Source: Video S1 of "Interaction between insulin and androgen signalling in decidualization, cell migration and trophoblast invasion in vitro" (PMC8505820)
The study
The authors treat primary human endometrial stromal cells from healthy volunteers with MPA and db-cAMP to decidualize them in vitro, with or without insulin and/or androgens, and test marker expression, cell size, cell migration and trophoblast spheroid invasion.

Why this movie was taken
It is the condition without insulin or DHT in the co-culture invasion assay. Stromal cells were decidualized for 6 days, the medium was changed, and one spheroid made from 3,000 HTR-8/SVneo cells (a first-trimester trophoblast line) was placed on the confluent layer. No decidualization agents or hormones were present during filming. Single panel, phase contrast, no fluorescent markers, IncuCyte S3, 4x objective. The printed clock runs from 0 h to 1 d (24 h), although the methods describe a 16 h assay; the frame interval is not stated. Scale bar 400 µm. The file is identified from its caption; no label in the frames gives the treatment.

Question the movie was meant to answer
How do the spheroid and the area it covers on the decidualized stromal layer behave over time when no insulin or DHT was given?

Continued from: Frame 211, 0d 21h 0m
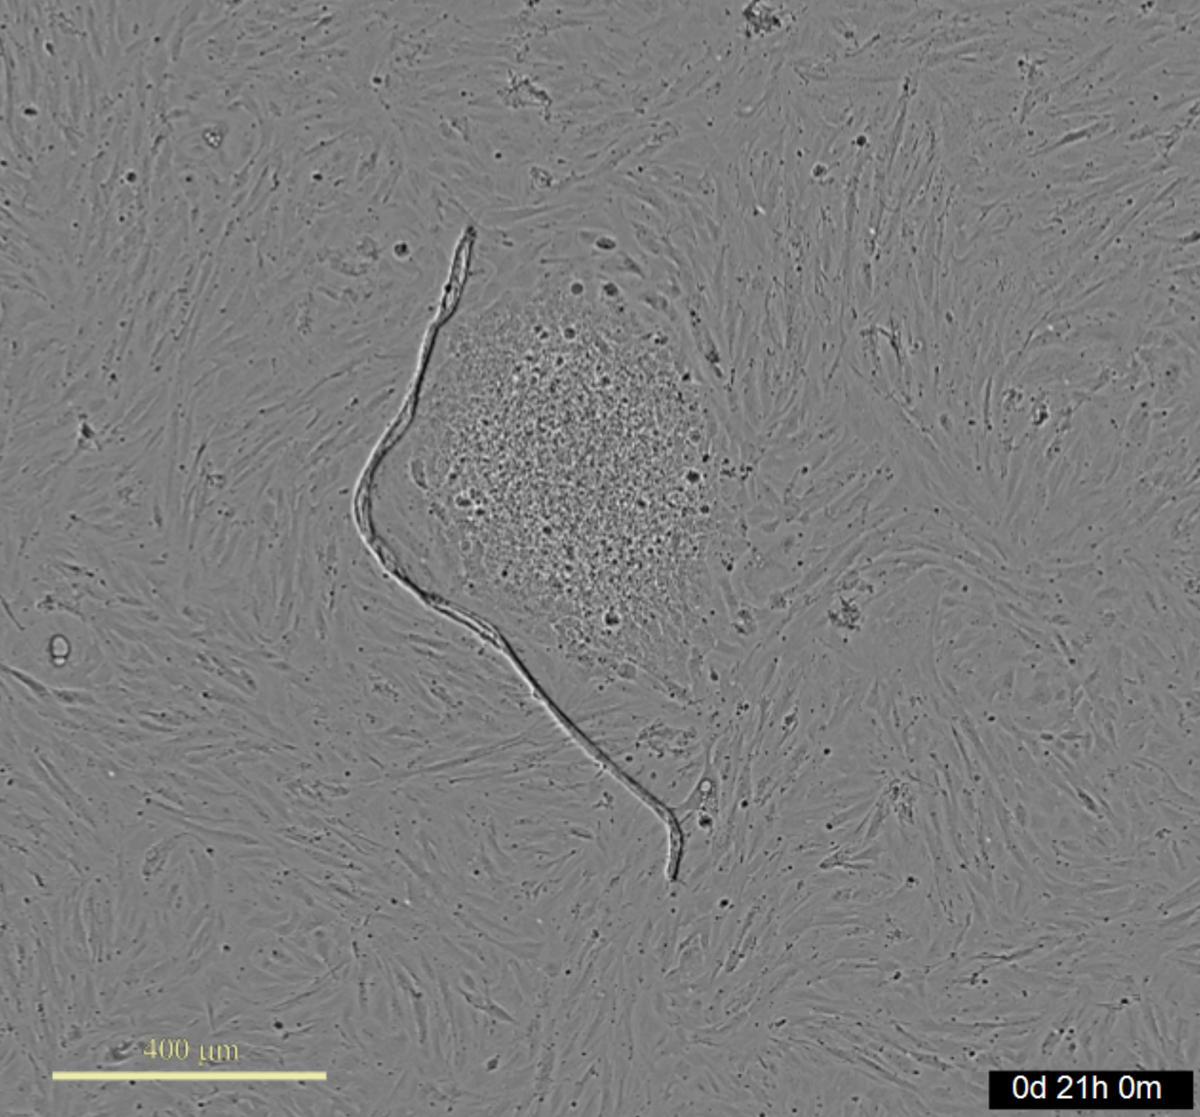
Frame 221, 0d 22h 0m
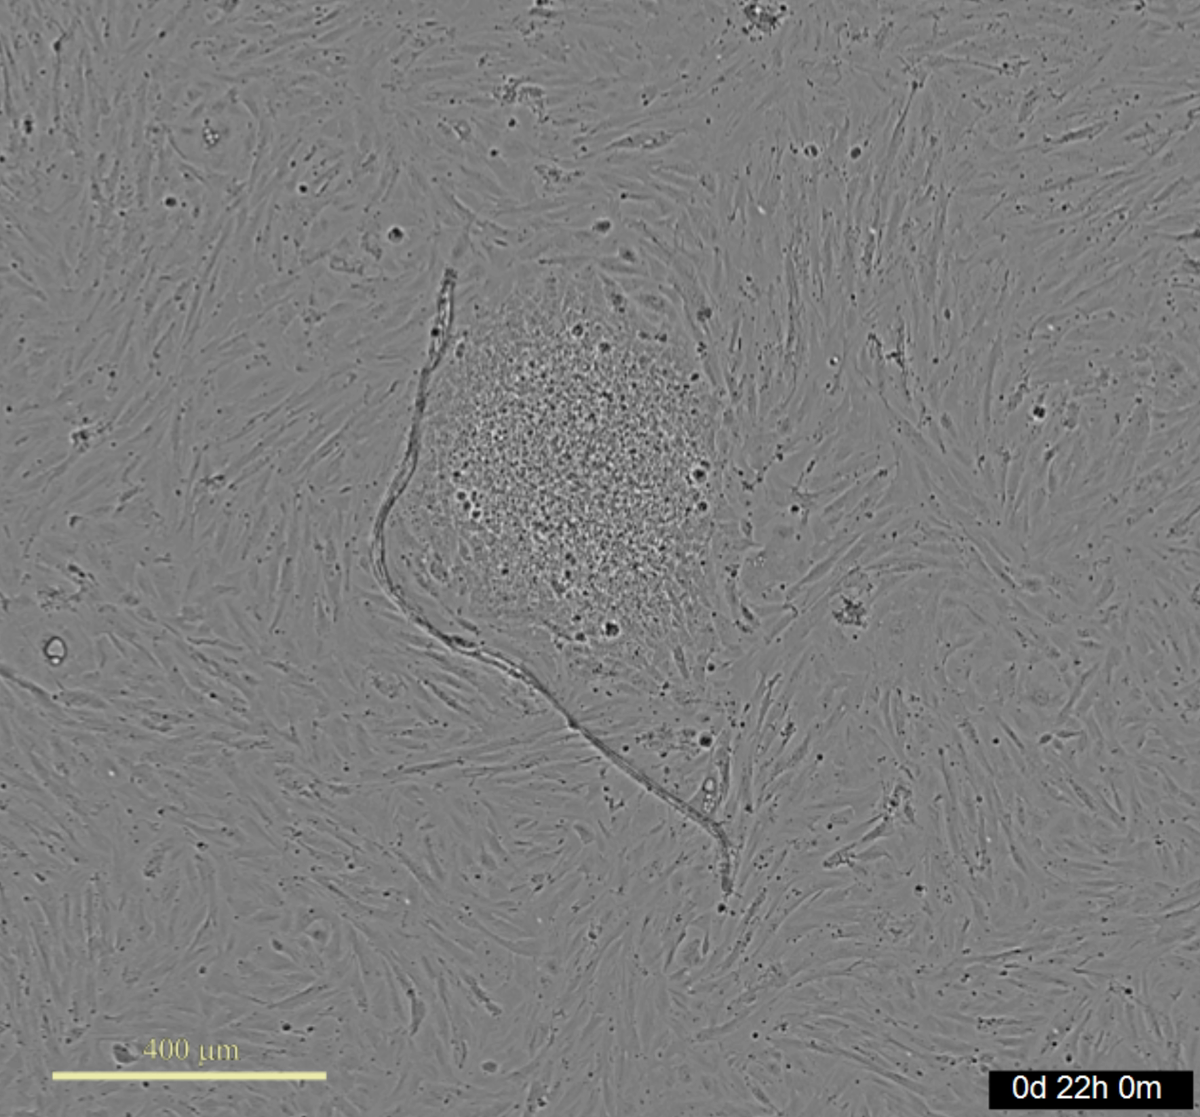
The trophoblast mound stays anchored and probably gains a little ground as a thin skirt. On the lower-left flank, faint fine texture reaches perhaps 30-40 µm farther, toward the fibre, and the patch is now about 540 µm long and 430-440 µm wide. This fits thin edge cells creeping over the layer, though stromal cells showing beside the fibre could add to it. The lower and lower-right fringe again shows slender shapes pointing away from the dense centre. Similar streaks were there two to three hours ago and had only faded, so they probably mark lastingly polarised edge cells, or stromal cells seen through a thin fringe, rather than a new burst of protrusion.

Just off the lower-right flank, a rounded granular body has given way to an elongated one, perhaps a cell spreading or a stromal cell realigning; its origin cannot be traced. The crescent-shaped body at the left margin has gone, so it was probably loose, or flattened.

Several large rounded bodies at the mound's margin barely moved, suggesting that they are attached to or held by it. The loose fibre shifted by up to about 80 µm without displacing the mound, and the stroma remains continuous, with no clearing.

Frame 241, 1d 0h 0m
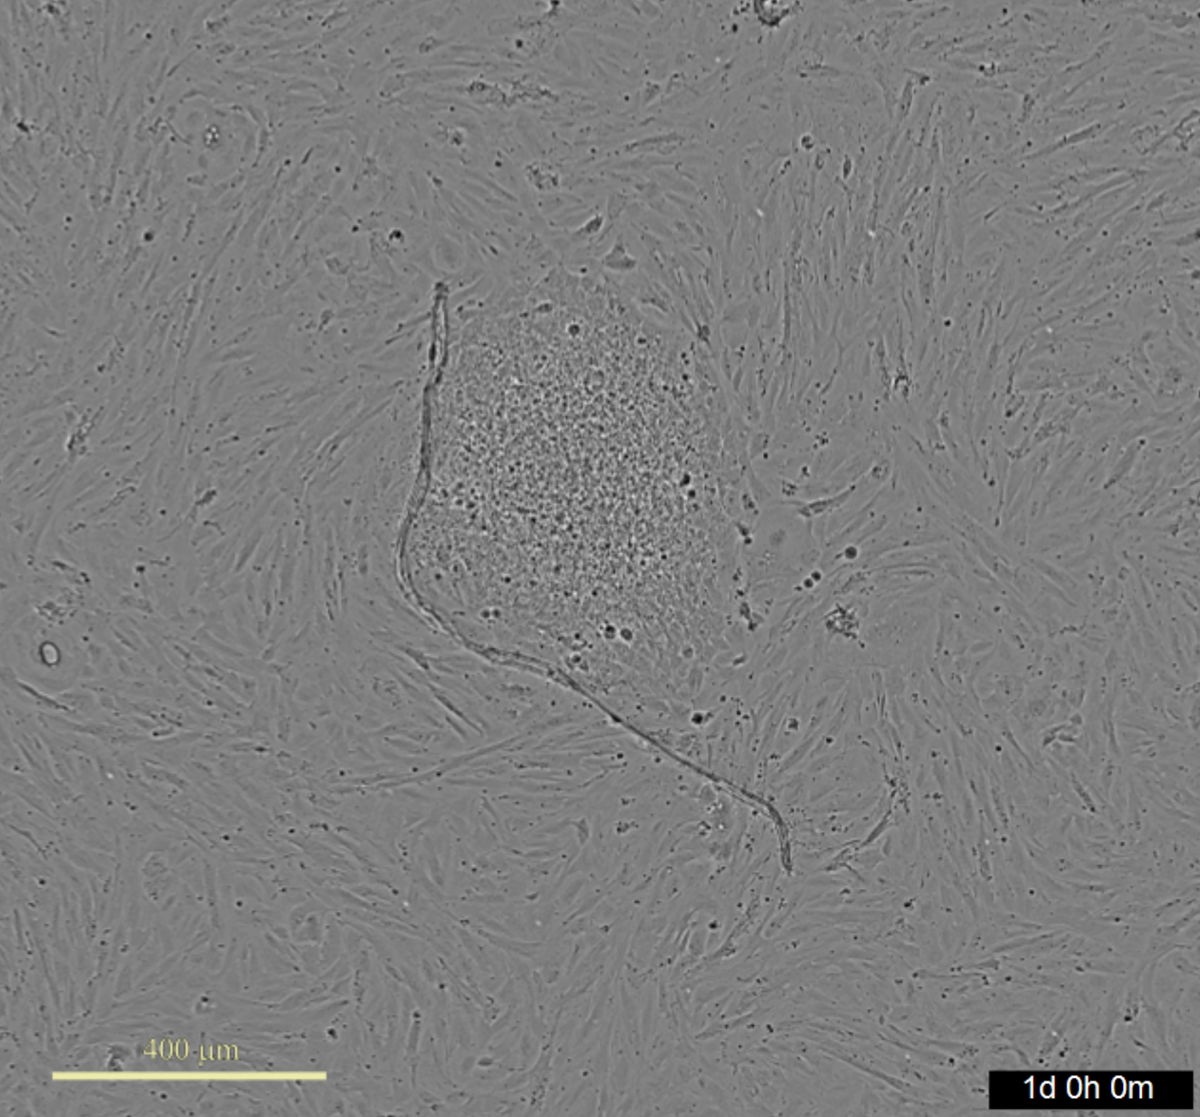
The trophoblast mound ends the movie as a firmly anchored, cohesive patch that is still levelling out and still gaining ground. On the lower-left flank, sparse texture has become dense and reaches the fibre, at least 20 µm farther than two hours ago, and the patch has lengthened by roughly 35-40 µm. It is now about 460-470 µm wide and close to 590 µm long, with soft edges and its left limit partly hidden. The dense centre stands out less as granular texture spreads toward the left and lower-right fringe, which fits core cells sinking and feeding the edge, though slight defocus could contribute.

Several rounded bodies at the left margin are no longer distinct, so my view that they were firmly held is weaker. Off the right flank, the large, flat stromal cell now shows its nucleus, with a slender, probably stromal, cell beside it. Its edge facing the mound lies about 45 µm farther out than at 12 h, so that cell has given a little ground or been pushed, although no gap opened.

Over 24 h, the ball has doubled in width and grown more in the other direction, so covered area has risen about fivefold. Trophoblast spreading and collapse of the ball probably explain most of this. Depth of invasion remains unknown.

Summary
Trophoblasts anchor to the stroma, then convert cell-cell adhesion into grip on the layer, so a ball becomes a low patch; integrins and actin protrusion are the likely machinery, though neither is visible here. The spheroid shifted about 230 µm in the first hour, slowed by 2 h and held its place by 4 h, so attachment probably formed then. It began flattening by 6 h. Edge cells loosened at 7–8 h, and fringe outgrowth was clearest at 8–10 h. The compact core sank into the fringe around 11–15 h.

Growth then slowed but did not stop. The patch lengthened from roughly 420 µm at 12 h to 460 µm at 14 h, 510 µm at 18 h and about 590 µm at 24 h, while width stayed near 390–430 µm until about 21 h and reached about 465 µm at the end. The trophoblasts stayed cohesive, with no escape confirmed. The surrounding stroma remained confluent, and the bundles that could be followed moved only a few micrometres. One large flat cell at the right flank is an exception: its near edge shifted about 45 µm outward between 12 and 24 h.

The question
Without insulin or DHT, the spheroid attaches, flattens and spreads as one patch. Covered area is about 1.2 times the start at 7 h, 3 times at 12 h, 4 times at 18 h and 5–6 times at 24 h. By 15–17 h, near the stated 16 h endpoint, most internal collapse has happened but spreading continues.

The movie answers the question clearly for covered area (0, 7, 12, 18 and 24 h frames), with soft edges and the fibre adding error. It answers invasion only partly: phase contrast cannot show depth or what happens to stroma beneath the patch. In other work, stromal motility was needed for blastocysts to invade a decidualized layer (PMC3549986), so hidden stromal movement could matter here. One spheroid gives no variability, and no hormone effect can be judged here.

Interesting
Spreading becomes directional after 12 h: the patch lengthens more than it widens. Stromal bundles along both flanks run roughly the same way, so contact guidance is possible, but bundles beyond the lower end run across the axis and did not stop the advance. I am fairly sure of the elongation, but unsure of the cause. Test by correlating spreading axis with stromal alignment across many spheroids, or on patterned layers.

The patch is probably still multilayered at 24 h. If volume is conserved, its mean height would be about 25–30 µm, and 3,000 cells would have only about 60–70 µm² each, small for spread cells. Cell loss or growth would alter this. Confocal stacks of labelled trophoblasts would test it and show whether cells enter the stroma.

A few large, flat stromal cells with granular centres lie among the slender ones, including the one that shifted near the right flank, present since the start. They could be more decidualized, senescent or simply well-spread cells; I am moderately sure they are distinct. Whether that cell was pushed or moved by itself is open. Stain for prolactin or IGFBP1, and for senescence-associated β-galactosidase, then map trophoblast advance around them.

